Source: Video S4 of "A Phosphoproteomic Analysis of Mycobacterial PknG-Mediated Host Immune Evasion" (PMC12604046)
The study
The authors infect mouse RAW 264.7 macrophages with Mycobacterium bovis BCG, either wild-type or lacking protein kinase G (PknG), and compare host proteins and their phosphorylation early in infection.

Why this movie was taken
It is part of checking the infection model. Live macrophages at about 70% confluence were given GFP-labelled wild-type BCG at a multiplicity of infection of 4. Green is bacterial GFP; grey is the transmitted-light image. No other fluorescent label is described for the live imaging. Single panel, Zeiss 880 confocal, 63x oil objective. Imaging began 8 min after infection; the printed clock (h:min:s) runs from 00:08:00 to 01:12:31 over 50 frames, so about 79 s apart if evenly spaced. No scale bar is visible.

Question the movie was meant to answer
Where are the bacteria relative to the macrophages over the first hour or so, and do the macrophages take them up, and if so when?

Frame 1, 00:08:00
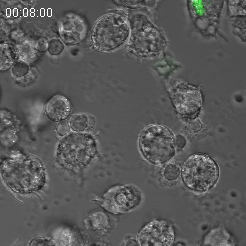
RAW 264.7 macrophages take up mycobacteria by phagocytosis. In other work, complement, mannose and related receptors bind the waxy BCG envelope, and actin pushes membrane around the bacterium until it closes into a phagosome. Wild-type BCG then hinders that phagosome's fusion with lysosomes, and secreted PknG is thought to help. This movie can test only the first part, contact and entry, because GFP marks the bacteria and nothing labels the phagosome or lysosome.

At 8 min the macrophages are mostly rounded and granular, with vesicles packing their cytoplasm. Several extend short ruffles and thin curved projections from their margins, which could be exploratory filopodia or retraction fibres. Some cells bear large clear vacuoles, and smooth spheres sit against others, probably blebs or remnants of dying cells.

Bacterial GFP is very uneven: one bright, irregular mass, probably a BCG clump, overlies an elongated, vacuolated macrophage at the upper edge, while most cells show none. Mycobacteria clump readily, so an average of four per cell need not mean four on each. The mass lies within the cell's outline, but one optical plane cannot separate engulfed from surface-bound bacteria. A flat, angular body between two macrophages glows faintly, perhaps from autofluorescence or debris rather than bacteria.

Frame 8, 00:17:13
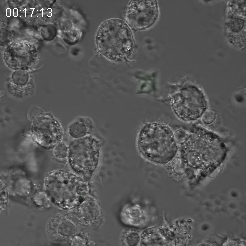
Two macrophages touch the same GFP-bearing body within the first minutes, then let it go. At 09:19 the angular body lies pressed between the reaching margins of its upper and lower neighbours, and GFP along its arms is about six times brighter than at 08:00. New GFP cannot form that fast, so jostling probably turned bacteria into the focal plane; the body is now more likely BCG than debris. By 11:57 both cells have rounded away and the body lies free with only a faint glow, so this contact did not become capture. By 17:13 the lower neighbour sends thin projections toward it again.

The macrophage carrying the bright clump is mostly past the upper edge by about 13 min, so GFP drops out of the field because the host has moved, not because bacteria were killed. The clump travelled with the cell, so it was at least firmly attached, though not proven engulfed.

A rounded macrophage at lower right spreads between about 10 and 13 min into a broad, angular sheet with a ruffled rim. Integrin adhesion and Rac-driven actin growth probably power this; it carries no obvious GFP, so bacterial contact need not be the trigger. On the left, a large granular macrophage crawls in and meets its neighbour. From about 13 min a very faint GFP-channel spot is visible inside it and moves with it, which could be out-of-focus BCG or an autofluorescent inclusion.

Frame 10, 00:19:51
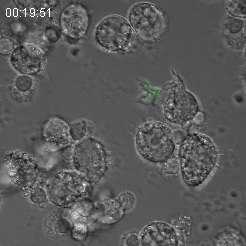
A macrophage reaches the BCG-bearing body a second time. At 18:32 it points a tapered projection at the body, and by 19:51 its granular leading edge sits right beside it, while a longer spike now points away. The body has turned, and GFP along its arms is about five times brighter than at 18:32, brightest at the tip facing the cell. As at 09:19, GFP flares when a cell is against the body. GFP synthesis is too slow to explain brightening within 79 s; the cell more likely tugged or jostled the body, bringing bacteria into the focal plane. The repeat makes BCG, as a clump or as bacteria stuck to debris, the better reading. It remains outside, with no visible cup around it, so this is contact at most, not uptake.

The macrophage that had spread broadly below retracts to a compact oval by 18:32, later with fine marginal fibres, so its spreading was transient, probably through actomyosin contraction and adhesion release. It shows no obvious GFP.

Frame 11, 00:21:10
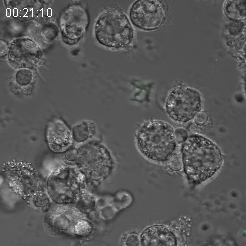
The macrophage breaks off its encounter with the presumed BCG body without engulfing it. Its tapered front and upper spike are gone and the cell is nearly round, with only a short granular fringe on top, while the angular body lies clear of it across a visible gap. Losing a protrusion this fast fits actin disassembly with myosin contraction, perhaps because too few receptors engaged to hold the contact, though the touch itself was never certain.

The body's GFP falls back to a faint glow, but 79 s is too short to infer bacterial killing, and the body never entered an acidic phagosome. It has turned and its outline is sharper, so its bright part probably left the focal plane; its bacterial identity stays likely, not proven.

A small GFP spot appears at the lower right edge, away from any clearly outlined macrophage, probably drifting BCG. The once-spread macrophage turns angular again with a pointed lower end, so its edge is still remodelling.

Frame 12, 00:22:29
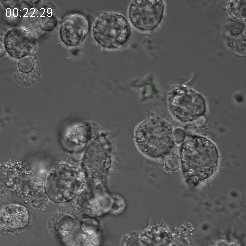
The macrophages keep rearranging in their crowded cluster, and still none visibly takes up BCG. An oval macrophage at the cluster's top edge shifts about half a cell width in 79 s, if it is the same cell, and now presses against the small rounded body beside its neighbour. Its dark rim and bright, blurred interior suggest it sits above the focal plane, so it is probably loosely attached and rolling or being pulled, since macrophages usually crawl more slowly. Its larger neighbour narrows and lengthens, with fine fibres on its outer margin, consistent with actomyosin contraction leaving retraction fibres. These cells show no obvious GFP, so visible bacteria need not be driving this.

The macrophage that broke off from the presumed BCG body now sends a thin, curved projection from its top, roughly away from the body. The body has turned and lies closer, but a narrow gap remains and its GFP stays faint. The GFP spot at lower right is gone, which fits drifting bacteria better than uptake.

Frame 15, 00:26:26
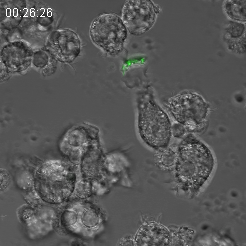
A second macrophage, the lower neighbour of the one that broke off, now reaches for the presumed BCG body, the strongest sign yet of active capture. By 23:48 its top has sharpened and put out fine projections; by 25:07 thin curved extensions reach the body, and by 26:26 the cell is pear-shaped behind a broad, thin front. Actin polymerisation probably drives this reach, perhaps guided by receptor contact.

The body jumps away from the cell as the extensions arrive, so it was probably pushed or turned rather than reeled in. It is now edge-on, with GFP bright and granular along it. This strengthens its bacterial identity; turning into focus explains the brightening better than new GFP.

The curved front could be an early phagocytic cup, but most GFP lies at its far edge, so entry is not shown. Meanwhile a macrophage on the opposite side tapers toward the body and nearly touches it. The crowded cluster below keeps reshuffling; the faint spot inside its large granular macrophage is visible again from 25:07, roughly thirty times dimmer than the body, so it may be out-of-focus BCG or autofluorescence.

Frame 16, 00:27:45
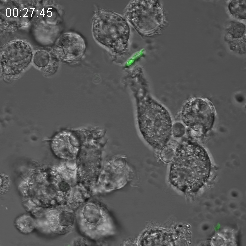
The lower macrophage commits more of its body to reaching the BCG-bearing body. The broad, thin front seen at 26:26 has become a thick neck filled with granular cytoplasm, its blunt tip just short of the body. Actin probably extended the edge first, with cytoplasm then flowing in behind it. This makes the earlier "early cup" reading less likely: the front became a pseudopod rather than closing around bacteria.

The body has turned again and looks like a compact, bright bar, outside both cells. The opposite macrophage tapers to its near end, so two cells may now be competing for it or jostling it. Neither visibly encloses it.

In the crowded cluster, the top macrophage rounds up and a large neighbour loses its smooth circular edge, through spreading or a height change. A small GFP spot reappears at lower right, now at the margin of a blurred macrophage; attachment is possible, but so is chance overlap.

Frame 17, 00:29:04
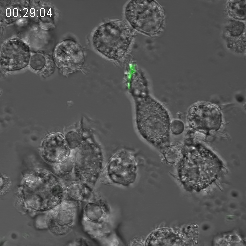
The lower macrophage has now caught the BCG-bearing body, the first convincing attachment seen for it. At 27:45 the bar lay across the gap beyond the pseudopod's tip; now it has swung round and its GFP runs along the tip's outer flank, overlapping a thin granular fringe. Receptor binding and actin-driven membrane spreading along the body probably hold it there, perhaps helped by retrograde pull. The pseudopod has a swollen end with a narrower base, consistent with membrane and cytoplasm gathering around the target. GFP still lies at the margin and one plane cannot show a sealed phagosome, so this is capture, with uptake perhaps under way.

The opposite macrophage loses its taper and rounds up, apparently yielding the body, though its fringe remains close.

In the crowded cluster, the right-hand macrophage rounds and pulls away, trailing a thin membrane sheet, while its elongated neighbour raises a spike. The lower-right GFP spot leaves its blurred macrophage's margin; only a faint streak appears nearby, favouring chance overlap over attachment.

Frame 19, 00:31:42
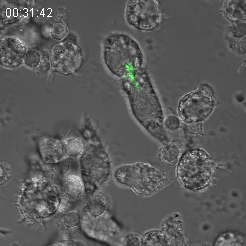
The lower macrophage advances around the captured BCG, but the opposite macrophage returns to the same target. By 30:23 the lower cell's front has widened so that GFP runs inside its outline rather than along its flank, as expected if actin-driven membrane is wrapping the body. Cytoplasm then fills the narrow neck, leaving a thick column with a tapered rear. Meanwhile the upper macrophage leaves its neighbour and extends a short, narrow process down to the front. By 31:42 it presses broadly against or over it, so my earlier reading that it was yielding was wrong.

GFP now straddles the junction, with its upper end within the upper cell's outline and its lower end in the lower cell's. Both may be gripping one clump too long for either to enclose quickly, though overlap in depth could look the same. Completed uptake is still unproven.

The macrophage that left the cluster puts out two lobes, then spreads a thin sheet toward its right-hand neighbour, without obvious GFP.

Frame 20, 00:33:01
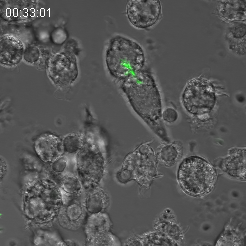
The two macrophages are still holding the same BCG clump, and neither has enclosed it. A pinched boundary now separates them more clearly, and GFP still crosses it, with the larger share within the upper cell's outline and a short end in the lower cell's. The clump has tilted, so the cells are probably pulling or turning it. The lower macrophage shortens and broadens at its front while its rear thins to a tail, as expected if actomyosin contraction drives cytoplasm toward the contact. Shared grip remains more likely than completed uptake, though overlap in depth is not excluded.

The macrophage below withdraws the thin sheet it had spread toward its right-hand neighbour, becoming ragged and spiky, so that spreading was brief. Another macrophage enters from the right, pointing a blunt process at the same neighbour. None of these shows obvious GFP. Small GFP spots appear at the left edge, too far out to assign to a cell.

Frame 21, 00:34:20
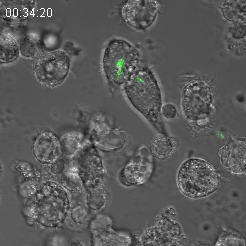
The two macrophages have divided the BCG clump between them. At 33:01 one band of GFP crossed their boundary; now the larger piece lies well inside the upper cell's outline, a short rod stays in the lower cell's front, and a clear gap spans the junction. The upper piece has swung to line up with its cell while the rod barely moved, so each now seems to follow its own host. Opposing actomyosin pull probably broke the loosely held clump, though a middle section leaving focus could look similar. This is the strongest evidence yet for uptake, by both cells, but sealed phagosomes remain unproven.

Near the right-hand macrophage, the faint streak sharpens into a GFP-bright rod just beyond its fringe; the cell has withdrawn its blunt process from its neighbour. The ragged macrophage contracts into a compact oval, and a smooth lobe swells from the crowded cluster's top, both without obvious GFP.

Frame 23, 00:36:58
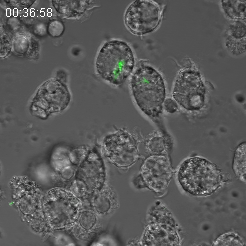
Both macrophages now carry their own share of BCG, which favours internalisation in each. The upper cell loses its tapered rear and rounds up, and its contact with the lower cell narrows. Its bacteria stay within its outline as the cell reshapes, turning and loosening into granular strands. The lower cell's rod also stays inside the front, dimming and looking branched by 36:58, probably from tilt or several bacilli coming into view rather than killing. GFP follows each host as the two draw apart, supporting a divided clump over mere overlap, though closed phagosomes remain unproven. The lower cell's tail meanwhile stretches into a long, thin strand, probably because its rear adhesions still hold.

The smooth lobe on the cluster was probably a separate macrophage: by 35:39 a spiky cell stands free there, then rounds up. The right-hand macrophage briefly touches its neighbour and withdraws; the free rod beside it disappears, and uptake cannot be told from drift. Another GFP spot appears outside the margin of a granular, spread macrophage on the left.

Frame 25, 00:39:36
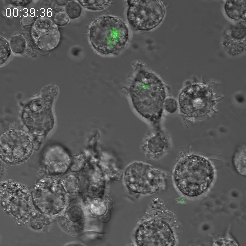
The two macrophages separate completely, and each keeps its share of BCG, the best support yet for a divided clump and for uptake by both. By 38:17 the upper cell has let go. It then moves most of a cell width away to the macrophage above, probably rolling as well as crawling, since it is now round. Its GFP travels with it and spreads into a looser patch well inside the outline, as expected if the cell turns or the bacilli are rearranged within it. The lower cell's branched GFP stays near its front, which puts out a new blunt, granular lobe. Its tail shortens, probably as rear adhesions release, and ends at the small granular body below. Sealed phagosomes still cannot be shown.

In the cluster, a rounded macrophage presses against its elongated neighbour, then overlaps it, while a ruffled projection rises from the contact. The left-hand GFP spot disappears, and a wispy one appears outside the right-hand macrophage's lower margin, so some BCG remains free.

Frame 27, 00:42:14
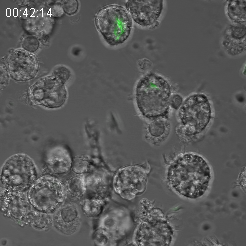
The two infected macrophages keep their BCG through marked shape changes, which further favours uptake by both. The upper cell presses against its neighbour and becomes egg-shaped, its GFP lengthening into a strand within the outline. The lower cell's rear tail shortens fully by 40:55, drawing the small granular body up against it while the cell barely moves, so actomyosin contraction probably pulled on a real attachment. Its front lobe narrows, then by 42:14 appears as a separate granular fragment, perhaps pinched off or joined by a thread out of focus; the GFP stays in the cell.

A bright BCG clump appears in open medium beside this cell at 40:55. By 42:14 only a blurred, angular body without visible GFP lies nearby, probably the same clump leaving focus rather than bacteria killed. Another GFP streak now lies just beyond the bottom macrophage's fine projections, so contact is possible but capture is not shown. In the cluster, the right-hand macrophage moves in and ruffles, without obvious GFP.

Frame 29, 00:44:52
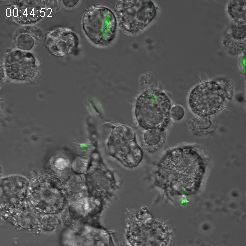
A third macrophage, the large one at lower right, now makes contact with BCG and may be starting to capture it. By 43:33 it has lost its smooth round edge on the side facing the cluster, and by 44:52 it is broad and ragged with fine projections. A bright GFP clump abuts its lower margin, with a thin strand reaching into the outline. Spreading began before visible contact, so cell-wide actin remodelling probably brought the edge to drifting bacteria. Most GFP is still outside, so uptake is not shown.

The two infected macrophages keep their BCG, again favouring uptake. The lower cell's front fragment is now joined to it by a granular fringe, so my "pinched off" suggestion looks less likely.

The drifting angular body regains faint GFP along its edges, supporting loss of focus rather than killing. A vacuolated macrophage leaves the cluster and stretches a curved projection toward it, without contact. Another free BCG bundle appears above the cluster.

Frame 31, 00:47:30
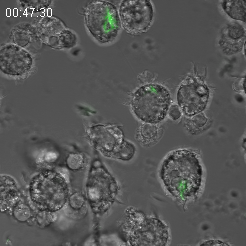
The third macrophage goes from touching its BCG clump to drawing it in within about 2.6 min, the clearest contact-to-entry sequence so far. At 46:11 a small lobe surrounds the GFP below the main cell body, while another side throws out a ragged ruffle. By 47:30 both have withdrawn, and the smooth, teardrop-shaped cell holds most of the GFP inside its outline, with a thin end still at its pointed margin. Actin-driven membrane probably wrapped the bacteria, then actomyosin contraction pulled the lobe inward. Entry is likely but perhaps incomplete, and a closed phagosome is not shown.

The two earlier infected macrophages keep their BCG; in the upper one it opens into a branched loop, probably by turning or loosening.

The vacuolated macrophage reaches the angular body with a thin process at 46:11, but by 47:30 the body lies free again, so contact failed to become capture. The bundle above the cluster fades to dark wisps, probably leaving focus.

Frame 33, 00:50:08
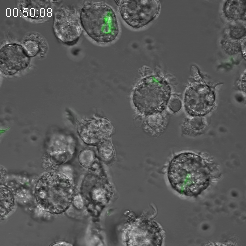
The third macrophage consolidates its catch, which makes entry more likely. By 48:49 its pointed lower margin has withdrawn and it is nearly round, with GFP now reaching from that margin toward the cell's middle. Contraction of the capturing edge probably drew the bacteria inward while the cell rounded up. By 50:08 the edge on the opposite side, away from the cluster, is ruffling, so its actin has turned to probing elsewhere. One end of the GFP still touches the margin, so a sealed phagosome is not shown. The two earlier hosts also keep their BCG.

The vacuolated macrophage raises a dark spike near the angular body at 48:49, then withdraws it and rounds up closer, without clear capture. Its elongated neighbour shortens its rear tail, consistent with adhesion release. Near the upper infected cell, a spread macrophage contracts, then moves against it. The dark wisps above the cluster stay almost without GFP, so their bacteria probably remain out of focus. Other small GFP rods lie free at the left edge and near the cluster.

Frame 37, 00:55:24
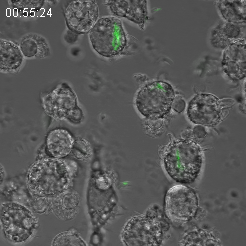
The third macrophage appears to finish taking in its BCG. At 51:27 the GFP shifts inward, leaving only a faint end near the margin; by 52:46 it is clear of the edge, and it stays a long central strand through 55:24 as the cell shifts and ruffles. Actomyosin flow probably carried the captured bacteria inward, giving about 8 min from first visible contact to this position. This is strong evidence for uptake, although one plane cannot exclude bacteria lying on top or show phagosome closure.

The two earlier hosts also keep their BCG. In the upper one, the loop collapses into a narrow band, probably through turning or packing, while a ruffle forms nearby.

The vacuolated macrophage reaches the faintly GFP-bearing body at 51:27, then rounds up and leaves both the body and its elongated neighbour, which stretches into a spindle. What is probably the same body then lies against the upper margin of the rounded macrophage at the top of the cluster from 52:46 to 55:24, still outside it, so it has changed neighbours without being engulfed. A separate GFP-bearing body at upper right comes to lie against a newly arrived macrophage at 54:05, and by 55:24 thin processes reach from that cell toward it: contact, not yet capture. A blurred macrophage sharpens into focus beside the third host, probably settling from above.

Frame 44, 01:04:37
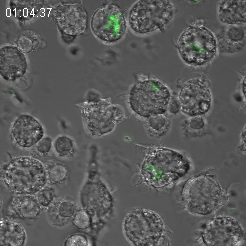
A fourth macrophage, at upper right, captures BCG and draws it inward within about 8 min, repeating the third host's sequence. At 55:24 a blurred body with only a trace of GFP lies at the ends of its thin processes. By 56:43 a bright clump sits there, probably the same body in focus, at the tip of a short process. At 58:02 the cell tapers around most of the GFP, leaving a small piece outside. The cell is round by 1:00:40 with GFP at its margin, then GFP moves inward and is central at 1:04:37. Actin-driven wrapping followed by actomyosin-driven retraction fits this order, but phagosome closure is not shown.

The three earlier hosts keep their BCG. The third polarises, with a ragged, spiky front and smooth, tapered rear, and its strand becomes branched, probably by turning or loosening. A long projection extends toward a small free BCG clump without touching it. The faint body beside the rounded cluster macrophage stays near its margin to about 59:21, even where fine projections reach it, then drifts off by 1:00:40, so again contact did not become capture. Another macrophage without obvious GFP crawls away from the cluster and spreads, so migration continues with or without visible bacteria.

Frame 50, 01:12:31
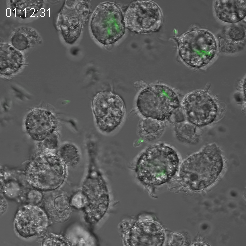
All four BCG hosts keep bacteria to the end, as expected after uptake. GFP in the upper host dims at 1:08:34 and 1:09:53 as the cell slides partly out of the field and its bacteria blur, then returns by 1:11:12, so position and focus explain it better than killing. The third host pushes its ragged front out at 1:05:56, then retracts and rounds up. Its GFP becomes patchy and much weaker, to about a third by 1:12:31, probably as bacilli tilt or leave the focal plane. Another clump touches its margin at 1:09:53; a weaker signal lies in the ruffle there at 1:11:12 and just inside the outline at 1:12:31, so a second capture is possible. The brighter clump free above the cell at the end is probably a different one drifting past. The fourth host ends with new GFP at the tip of a short projection, perhaps a second contact.

The GFP-free migrating macrophage stretches between the spindle cell and third host at 1:07:15, then contracts and rounds free by 1:09:53, probably through actomyosin contraction and adhesion release. The faint spot in the large cluster macrophage has kept to that cell throughout, which fits something carried inside or on it.

Overall, capture followed by inward movement took minutes, beginning around 29 min, while many macrophages stayed without clear bacteria. Phagosome closure, lysosome fusion and PknG's role remain untested here.

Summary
RAW 264.7 macrophages probe their surroundings with actin-rich projections, grip BCG clumps they meet, and draw them inward, probably by actomyosin contraction. At 08:00 one macrophage already carried a GFP-bright clump, but it had mostly left the field by about 13 min. The others crawled, spread and rounded without visible uptake. Two of them touched a BCG-bearing body in the first minutes, clearest at 09:19, and let it go by 11:57; one reached it again at 19:51 and lost it by 21:10. From 23:48 another macrophage reached toward that body and held it by 29:04. A second gripped the same clump by 31:42, and by 34:20 each had its own piece. They separated fully by 38:17, each keeping its bacteria. A third macrophage touched BCG at 44:52 and held it centrally by 52:46. A fourth met a BCG body at 54:05, took most of a clump within its outline at 58:02 and had it centrally by 1:04:37. All four kept GFP to 1:12:31, while many neighbours showed none clearly. In other work, pathogenic mycobacteria including BCG then hinder phagosome–lysosome fusion, with PknG implicated (PMC7606305), which nothing here reports.

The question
The movie answers this partly. BCG is found free in the medium, at macrophage margins and within macrophage outlines, with very uneven loads. Uptake is strongly supported in four macrophages: the first two between about 29 and 39 min, the third from 44:52 to 52:46, and the fourth from about 56:43 to 1:04:37. The clearest evidence is the divided clump at 34:20, the third cell's contact at 44:52, and the GFP retained within all four hosts at 1:12:31. The cell already loaded at 08:00 may have taken up BCG before imaging began. A large macrophage in the lower-left cluster carries a very faint spot from about 13 min to the end, which may be out-of-focus BCG or autofluorescence. One optical plane without a membrane label cannot prove phagosome closure or exclude bacteria lying above or below a cell, and one field cannot give an uptake rate.

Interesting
1. Two macrophages apparently split one BCG clump (29:04–39:36). Sharing could break aggregates and spread infection between cells. I am fairly confident that both kept bacteria, less so that pulling broke the clump. Fast z-stacks with a membrane dye, with and without myosin inhibition, would test this.

2. Contact often failed to become capture. The first BCG body was touched and released at 09:19 and probably again at 19:51 before it was caught. Another, faintly GFP-bearing body was reached by the vacuolated macrophage at 46:11 and 51:27, then lay beside a rounded neighbour from 52:46 to about 59:21 and drifted off. Receptor engagement, target shape or the cell's condition may limit uptake. The failures are fairly secure, although the second body was mostly out of focus; the cause is a guess. Scoring many contacts with dispersed versus clumped BCG, opsonised or not, would help.

3. Hosts acquired BCG at different times, and many macrophages stayed without clear GFP. Bulk early phosphoproteomics may therefore mix infection stages with bystanders. The unevenness is clear here, though unlabelled or out-of-plane bacteria could be missed, and its effect on the proteomics is speculative. Synchronised infection, then sorting GFP-positive cells with outside-bacteria staining, would test it.

